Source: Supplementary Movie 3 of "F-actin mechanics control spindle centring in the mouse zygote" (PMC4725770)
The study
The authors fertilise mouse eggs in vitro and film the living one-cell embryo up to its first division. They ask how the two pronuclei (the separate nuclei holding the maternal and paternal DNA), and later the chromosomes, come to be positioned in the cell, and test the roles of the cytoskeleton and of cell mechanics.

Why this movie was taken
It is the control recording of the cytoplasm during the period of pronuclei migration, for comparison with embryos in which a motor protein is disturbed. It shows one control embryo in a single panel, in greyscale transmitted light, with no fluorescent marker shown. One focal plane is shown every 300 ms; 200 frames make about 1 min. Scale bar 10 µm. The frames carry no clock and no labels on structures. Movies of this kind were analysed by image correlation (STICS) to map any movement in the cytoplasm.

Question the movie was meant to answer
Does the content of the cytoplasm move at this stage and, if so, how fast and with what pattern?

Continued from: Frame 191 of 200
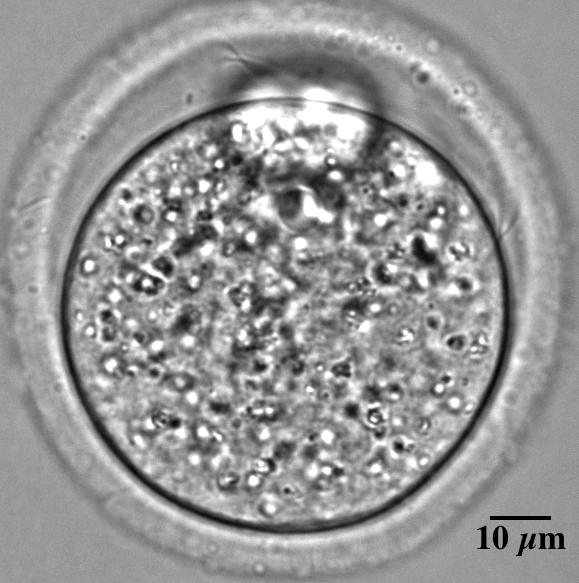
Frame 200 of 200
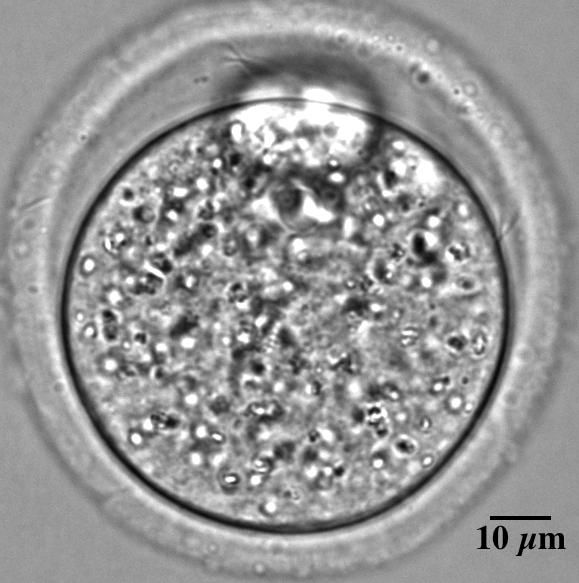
The cytoplasm ends the minute as it began, stirring actively without visibly carrying its contents in a shared direction. Over the last 2.7 s, a dark clump emerges beside the central patch, mostly after the first second, while a compact rosette-like cluster deeper in the cell opens into a branched form within about 0.5 µm of its place. The dark patch left of centre regains contrast, another reversal that suits turning or bobbing in a mesh.

In the presumed pronucleus, the left body gains a darker centre, but the right body and lower rim are now visible together, which weakens my idea that they alternate because one structure tilts. The group makes no inward step; its faint outline remains about 2 µm nearer the pole than in the first seconds.

Over the minute, then, the contents do move, typically about 0.3 µm in 3 s and at most about 1 µm, in steps that mostly do not add up. Actin-myosin agitation is the likeliest drive, but this control alone cannot identify the motor. Averaged over the cell, any circulation or inward stream in this plane is slower than about 0.5 µm/min; a smaller bias moving the pronuclei over hours would need longer filming.

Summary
The fertilised egg keeps its cytoplasm agitated while its outline, and thus its cortex, stays still. Over one minute (frames 1-200, 0-59.7 s), lipid droplets, vesicles and probably clustered mitochondria moved in short, uneven steps, typically about 0.3 µm in 3-4 s and rarely as much as 1 µm, and repeatedly turned or bobbed through the focal plane. The ring-like vesicle cluster left of centre stayed within about 0.6 µm of its place from 16.5 to 27 s while changing from a bright-edged ring to a dark ring and then a clump. The central patch lost, regained and again lost its bright grains between 40 and 57 s. Displacements were only weakly shared by neighbours 4-7 µm apart and not at all beyond about 13 µm.

The presumed pronucleus, a thin-rimmed round body 7-8 µm wide beneath the probable polar body, did not move inward. Its outline slid about 2.4 µm toward the pole between about 2 and 39 s, mostly after 16 s, then came back about 0.5 µm. Work in mouse oocytes shows that Myosin-Vb controls a dynamic actin mesh and that such activity can centre large objects (PMC7054987). In mouse zygotes another group found no inward movement of oil droplets and assigns the slow phase of pronuclear migration to microtubules and dynein (PMC7864974). This movie cannot decide between them.

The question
The contents of the cytoplasm do move, and this movie shows that clearly. Typical granules move about 0.06 µm between frames (0.2 µm/s) but only about 0.24 µm net in 3 s (about 5 µm/min), so most of the motion cancels; beyond about 1 s the displacement grows roughly as the square root of time, as in a random walk. The pattern is local and undirected: drift in the first half of the minute does not predict drift in the second, and averaged over the cell any circulation or radial flow in this plane is below about 0.5 µm/min. Slower drift, or flow in depth, could remain hidden. The control alone does not identify the motor, but in the paper's companion movie of one embryo expressing the Myosin-Vb tail (Supplementary Movie 5) the cytoplasm moves only about a fifth as far in the same time. That supports Myosin-Vb-dependent stirring, with the caution that it compares two embryos.

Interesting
First, granules 3-8 µm from the cortex move about a quarter less than those deeper in the cell (0.21 against 0.27-0.29 µm in 3 s), although they are equally well recognised from frame to frame. The outer cytoplasm may be stiffer or less driven. Confidence is moderate. Three-dimensional tracking against distance from the cortex, with and without actin disruption, would test it.

Second, the round outline of the presumed pronucleus slides poleward (frames 56-130) at about 5 µm/min, past a bright wedge and dark bodies that move much less. That is over ten times faster than known pronuclear migration, and outward. It could be a pronucleus pushed or tilted by the stirring, with the dark bodies as nucleolus precursors or vesicles at another depth, or the round body could be a large vacuole. Confidence in the movement is high, in its identity low. DNA and envelope labels in a z-stack would decide.

Third, a thin thread outside the egg, near the polar body, creeps about 3-4 µm along toward the polar body during the minute, while a similar thread on the right does not move. It may be the tail of a surplus sperm, but it shows no beat, so passive displacement is likelier than swimming. Confidence is low; faster filming with a sperm label would test this.

